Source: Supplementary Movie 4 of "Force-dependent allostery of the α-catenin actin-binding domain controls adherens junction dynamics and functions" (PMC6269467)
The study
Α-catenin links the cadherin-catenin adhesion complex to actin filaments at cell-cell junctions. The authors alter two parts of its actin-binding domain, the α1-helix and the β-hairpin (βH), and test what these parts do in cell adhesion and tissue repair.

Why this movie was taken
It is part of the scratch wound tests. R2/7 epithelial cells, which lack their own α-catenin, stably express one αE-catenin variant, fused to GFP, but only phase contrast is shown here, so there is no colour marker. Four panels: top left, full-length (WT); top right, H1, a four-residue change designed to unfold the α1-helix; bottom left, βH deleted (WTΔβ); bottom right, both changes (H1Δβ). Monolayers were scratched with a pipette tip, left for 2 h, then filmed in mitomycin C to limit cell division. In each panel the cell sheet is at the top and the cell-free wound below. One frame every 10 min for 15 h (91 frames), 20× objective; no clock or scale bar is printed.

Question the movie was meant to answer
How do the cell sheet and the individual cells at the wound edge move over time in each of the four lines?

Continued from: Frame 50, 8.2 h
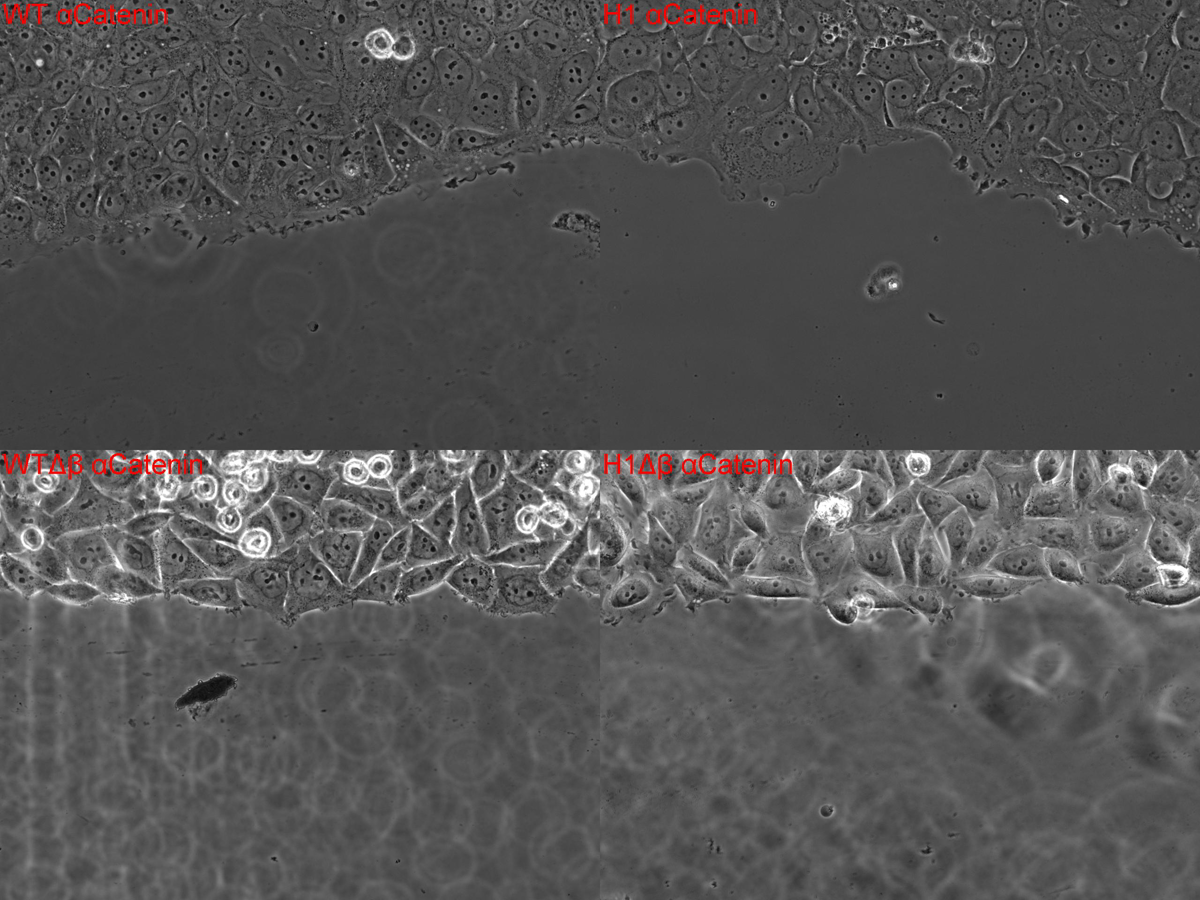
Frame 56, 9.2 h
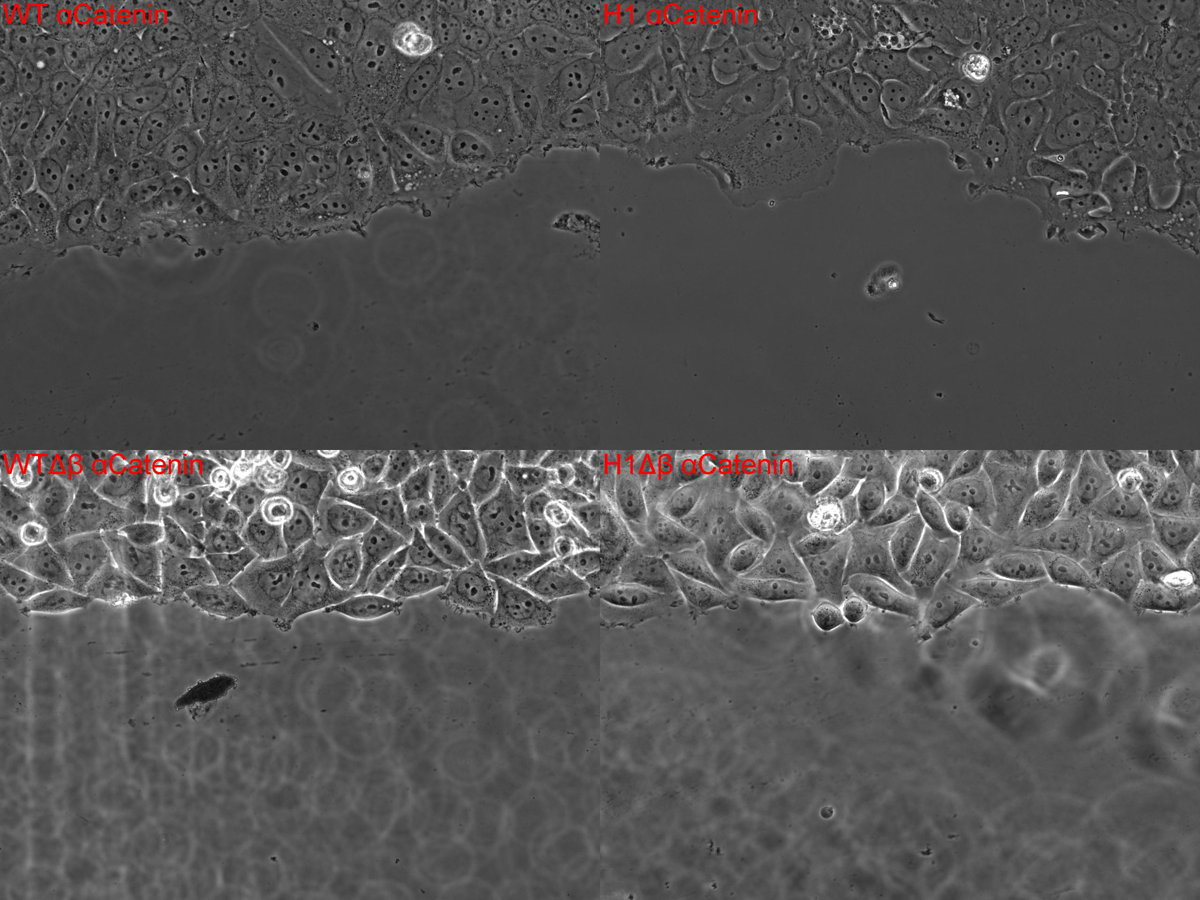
The H1Δβ daughters are still failing to regain a grip beside the wound. Both are round at 9.2 h and sit slightly beyond the margin. Weak attachment to neighbours and substrate could delay them, although a round cell can stay alive. Nearby, another H1Δβ cell extends a pointed protrusion from about 8.7 h, and the front around it gains a little less than WT.

In WTΔβ, the second daughter of the 6.7 h division is still round and drifts away from the wound, while several smaller round cells respread. Edge cells reshape separately, one lying as a spindle along the margin. Despite this, the WTΔβ front advances about as far as WT in this hour, so poorly aligned edge cells can still move a margin.

The WT sheet gains ground along much of its front through small, ruffled protrusions, with followers closely apposed. H1 gains least. One flank of its broad protrusion begins to fold while the rest thins into a faint lamella, so protrusion is partly reversible there, but its cells remain joined to the sheet. The collapsed H1 cell behind the front stays a granular sphere, and a second cell near it becomes filled with bright granules; both are probably dying.

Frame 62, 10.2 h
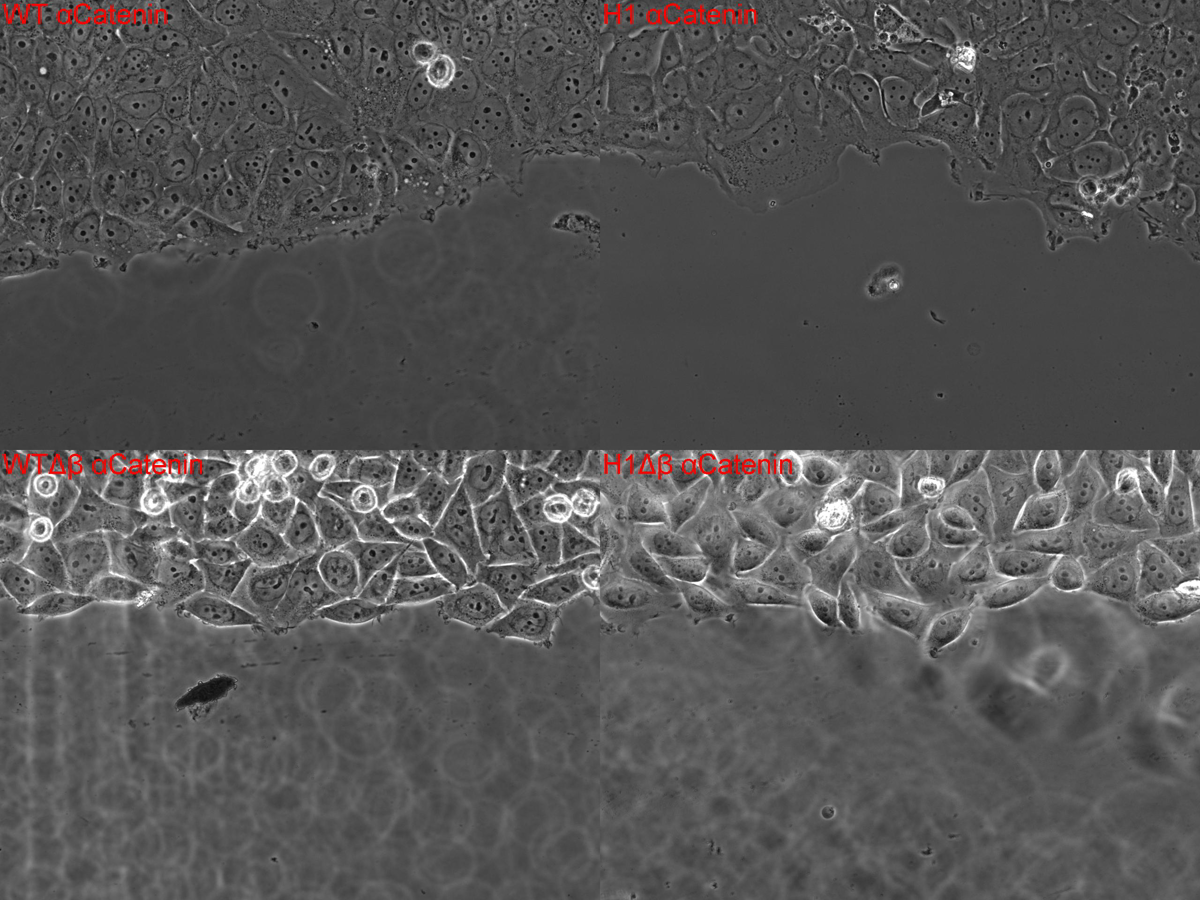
The H1Δβ daughters have regained their grip: from about 9.5 h the round pair beyond the margin flattens, and by 10.2 h they lie side by side as narrow cells at the edge. Their delayed spreading was therefore temporary. The neighbour with the pointed protrusion now moves its body out too, and the adjoining edge follows by much smaller amounts, so a single cell can lead without towing the sheet at its own pace.

In WTΔβ, the late daughter of the 6.7 h division finally respreads by about 9.7 h, two hours after its sister. One edge cell extends ragged protrusions and advances furthest, and the rest of the margin also edges forward, at close to the WT rate overall.

The WT sheet creeps forward as a continuous, ruffled front. Behind it, the two round cells present since about 1.7 h slide over each other and separate again by 10.0 h; they have moved across flat neighbours' nuclei, so they are probably poorly attached cells lying on the sheet rather than a new division. The H1 front gains little. A cell near its edge blebs from about 9.5 h, probably the third local death, yet the front beside it stays connected, consistent with retained cohesion.

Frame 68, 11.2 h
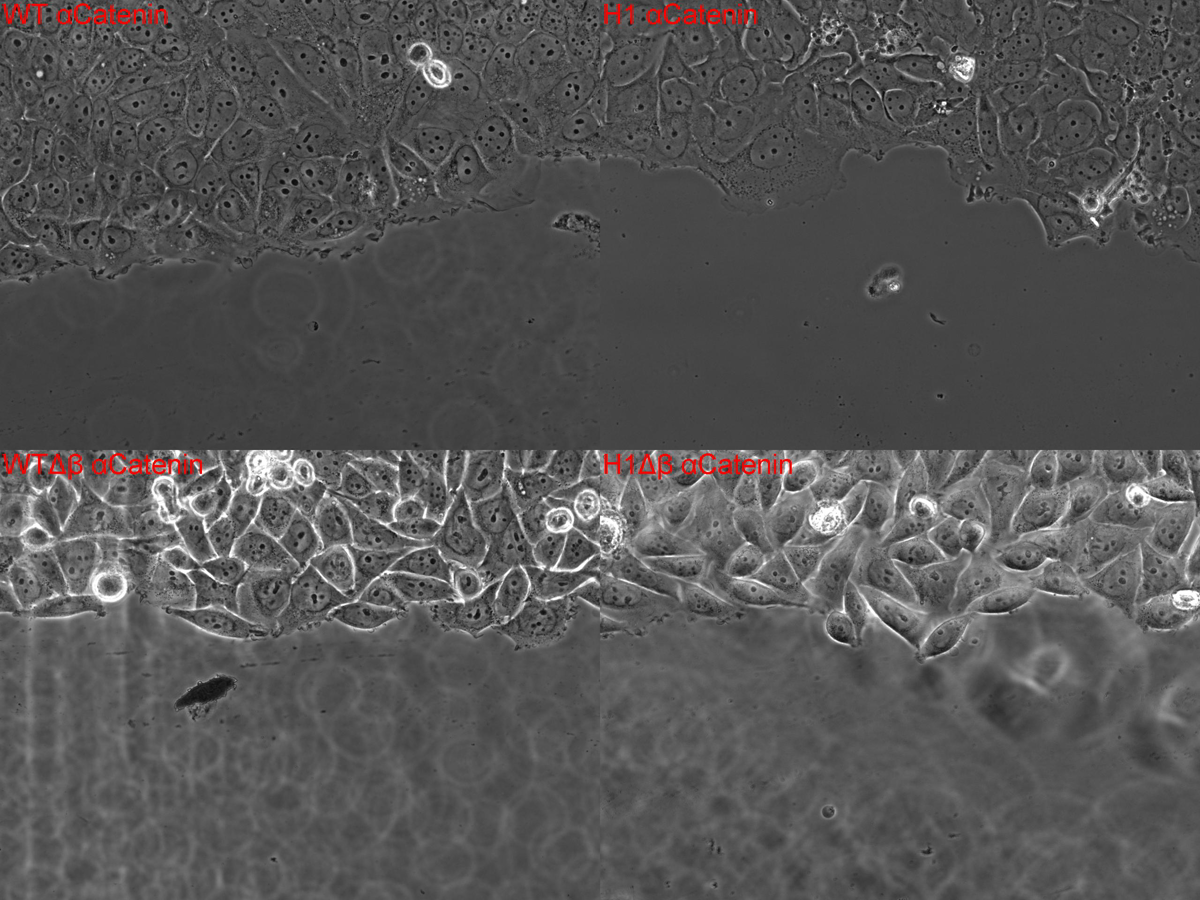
In WTΔβ and H1Δβ, individual cells keep losing or renewing their grip while their fronts advance about half as far as WT. A WTΔβ edge cell retracts from about 10.5 h and is a sphere by 11.2 h, leaving an indentation that its neighbours have not closed; it may be entering mitosis or have lost adhesion. The granular clump beside it is no longer visible, so it has probably detached, fitting death. Farther back, a round WTΔβ cell respreads by 11.0 h. In H1Δβ, one recently spread daughter becomes compact again and moves past the margin, so its recovery did not last. Elongated neighbours push out beside it as a small, loose group, and the flanking edge follows more slowly.

WT cells partly fill the lagging stretch with a thin, ruffled lamella as the rest of the front creeps forward. Their long-lived round pair turns but stays unspread, so poorly attached round cells are not unique to βH loss. H1 gains about as little as the βH-deleted lines, and its broad protrusion scarcely advances; the blebbing remains are drawn into a streak while nearby cells stay joined.

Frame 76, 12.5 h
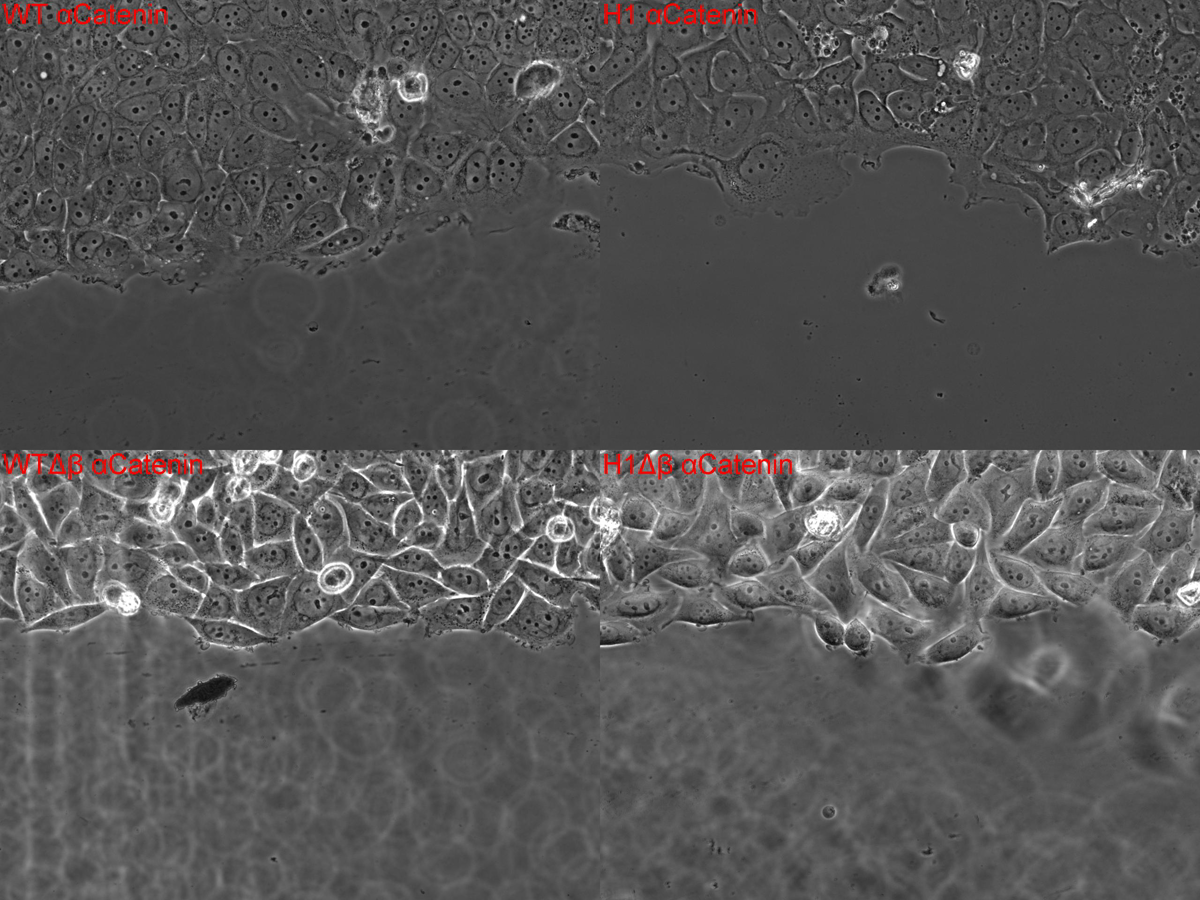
WTΔβ cells at the margin are still dividing while the rest of their front creeps on. The edge sphere blebs and becomes lobed by 11.7 h, then separates into two round bodies by 11.8 h, so mitosis now looks more likely than simple loss of adhesion. One body is bright and granular by 12.5 h and may be failing, while the other looks less bright and may be respreading; the indentation remains. A second WTΔβ cell behind the front rounds by 12.0 h and becomes oval, probably also in mitosis.

In H1Δβ, a second compact cell appears beside the one past the margin, possibly its sister losing spread area again. A neighbouring elongated cell turns along the wound, yet the H1Δβ front gains nearly as much as WT, and the flanks take part.

WT cells inch forward behind a thin lamella. Beside their round pair, a large flat cell becomes granular at 12.3 h and by 12.5 h has contracted into a ragged, blebbing body, probably dying; the smaller member of the pair is lost from view in the same place. Another WT cell rounds nearby. The H1 broad protrusion gains little and folds along one flank, but its cells stay joined.

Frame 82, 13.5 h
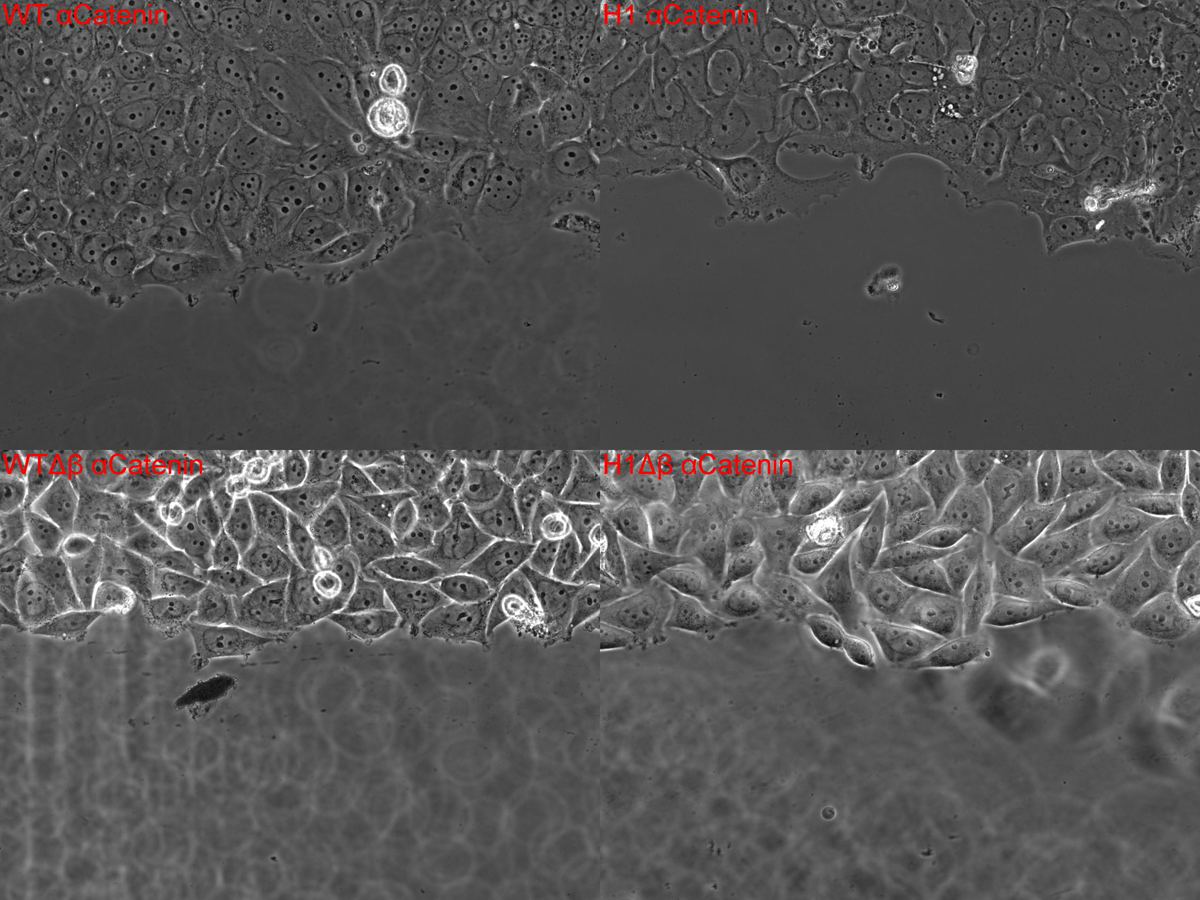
The H1 leading cell is losing its link to the sheet on one flank. As its body narrows and shifts sideways, a notch beside its broad lamella deepens from about 13.0 h into a bay that opens to the wound, with the neighbouring cells' own ruffled margin now free inside it. The cell stays attached at its rear and on the other flank. H1 cohesion is therefore strong but not unbreakable, and the front around it gains little.

In WTΔβ, an edge cell that was broadly spread at 12.7 h collapses into a blebbing sphere by 12.8 h, then becomes a rounded body with a granular clump. Such abrupt contraction and fragmentation favour death over division. Behind it, the oval cell blebs and resolves into two unequal round bodies by 13.3 h, probably a division. The body I thought was failing at the indentation loses its brightness, so respreading now seems likelier. The two compact H1Δβ cells elongate again while their front moves on at about half to two-thirds of the WT pace.

A WT cell behind the front becomes two-lobed by 12.7 h and flattens by 13.5 h, probably a quick division and respreading. The collapsing WT cell rounds into a bright sphere, with fragments shed around it, which fits death. The WT front inches forward.

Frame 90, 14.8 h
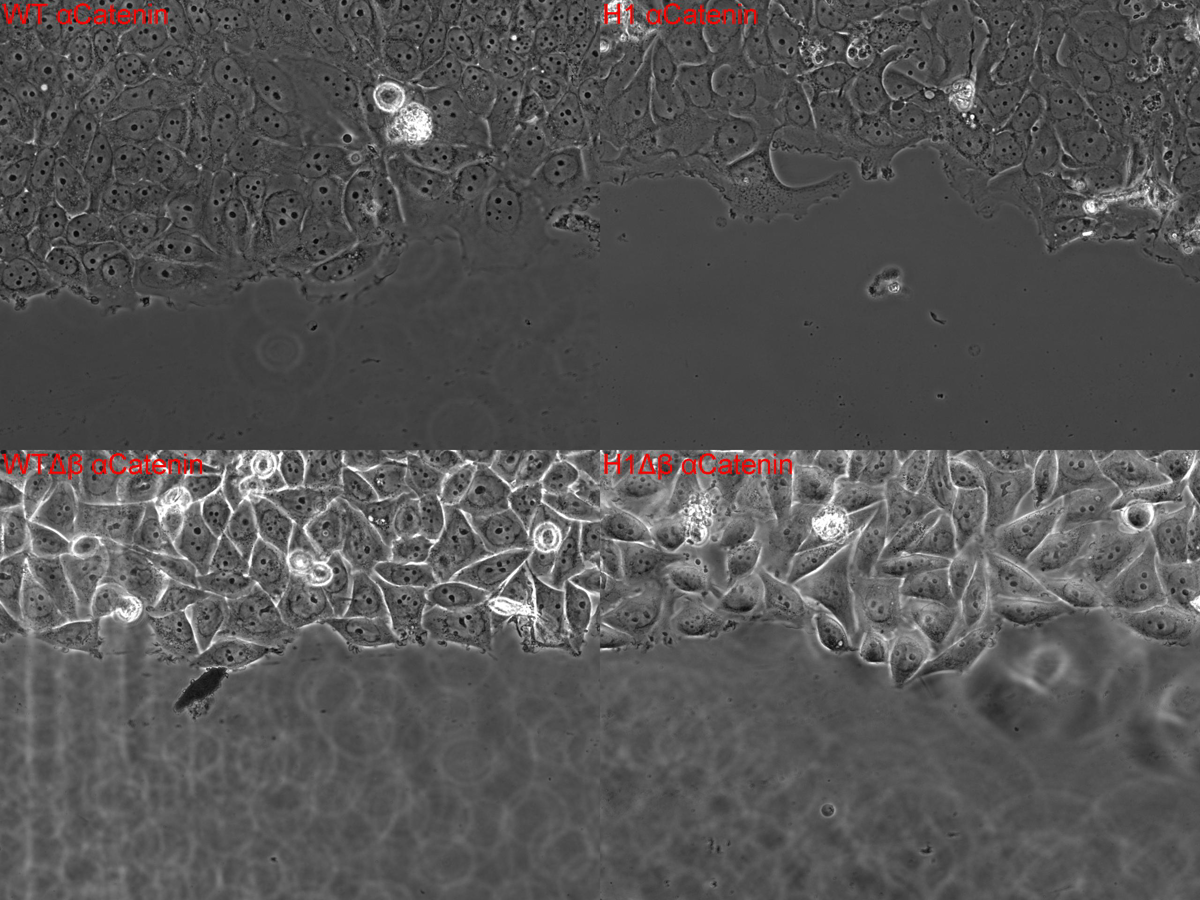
The WT sheet ends the movie closing its lagging stretch cooperatively. Edge cells there spread a broad, very thin lamella into the recess, and a large nucleus behind it moves toward the wound while neighbours stay apposed, so the bodies are following the protrusion. Behind the front, the collapsed WT cell is a densely granular sphere by 13.8 h, probably dead, while the round cell beside it stays smooth.

In H1, the bay deepens along the leading cell's free flank as the cell flattens. It still holds to the sheet at its rear and on the other side, so tension has probably parted one set of contacts without releasing the cell. The H1 front gains almost nothing.

H1Δβ cells push a pointed tip a little farther out as a small cluster, while the front as a whole hardly gains; farther back, one cell abruptly turns granular by 13.8 h, probably dying. The WTΔβ front, by contrast, advances about as far as WT here. One of its cells, at the indentation, rounds up again, so its respreading did not last. The collapsed edge cell becomes a bright spindle among granular fragments, making its death less certain. βH loss thus leaves motile, individually reshaping cells that still carry their front forward.

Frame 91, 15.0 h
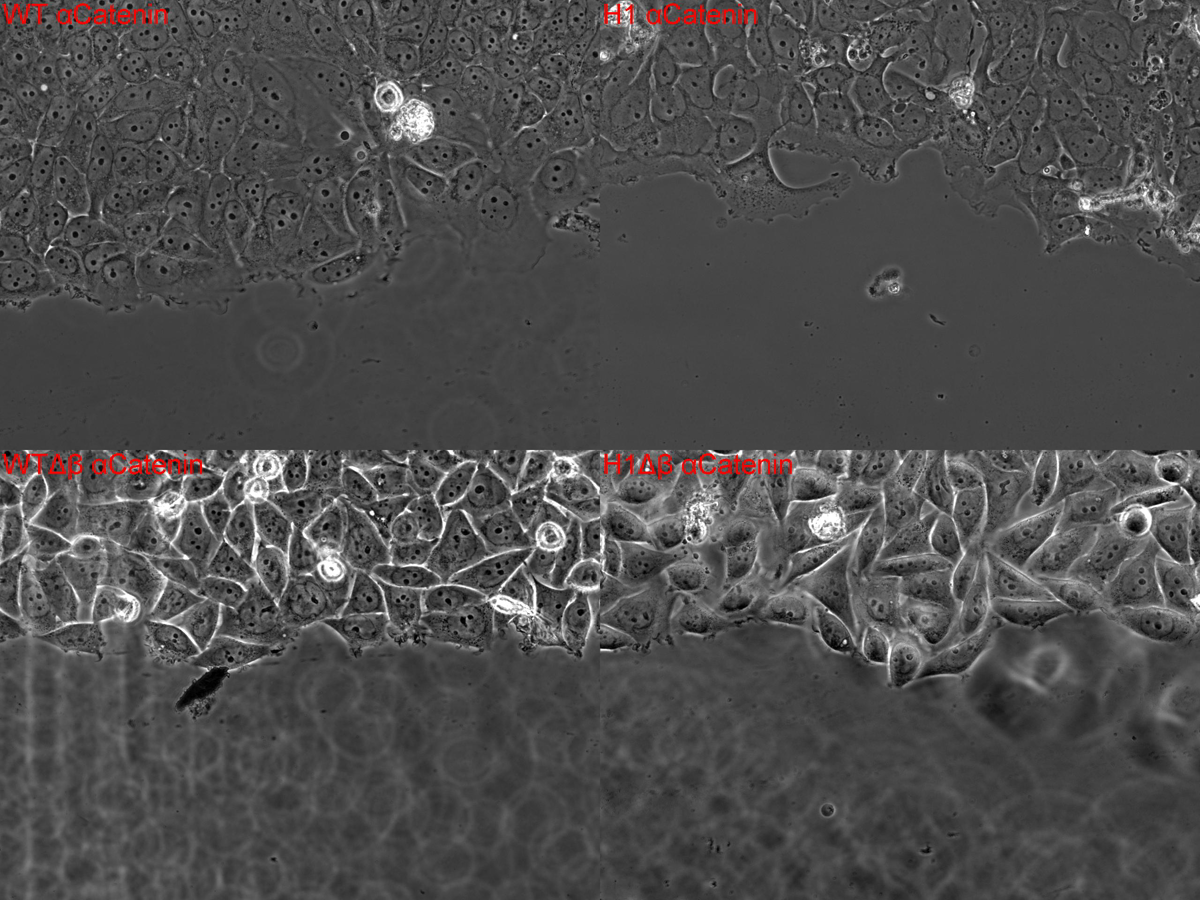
The βH-deleted cells are still changing their grip individually in the final ten minutes, too short a time for the fronts to move measurably. In WTΔβ, one member of a bright round pair behind the edge stays round. The other is no longer distinct and has probably flattened, or slipped against its neighbours. Elsewhere in that sheet, a cell deep in the layer and another nearer the wound look brighter and more compact, probably contracting, although this last frame also has a different contrast. The bright edge spindle persists, leaving its fate unresolved. In H1Δβ, the leading cell of the small cluster looks blunter and rounder than before, while the flanking edge stays put.

The WT lamella and the one-sided H1 bay show no clear change. So the movie ends with all four wounds open. WT has advanced furthest; H1, WTΔβ and H1Δβ have each gained roughly 60 to 70 per cent as much. WT and H1 remain mostly cohesive, H1 with a local parting, while the βH-deleted cells still reshape separately. βH loss may weaken force sharing through junctions, but junctional force was not measured, and these fronts did not move less than the H1 front.

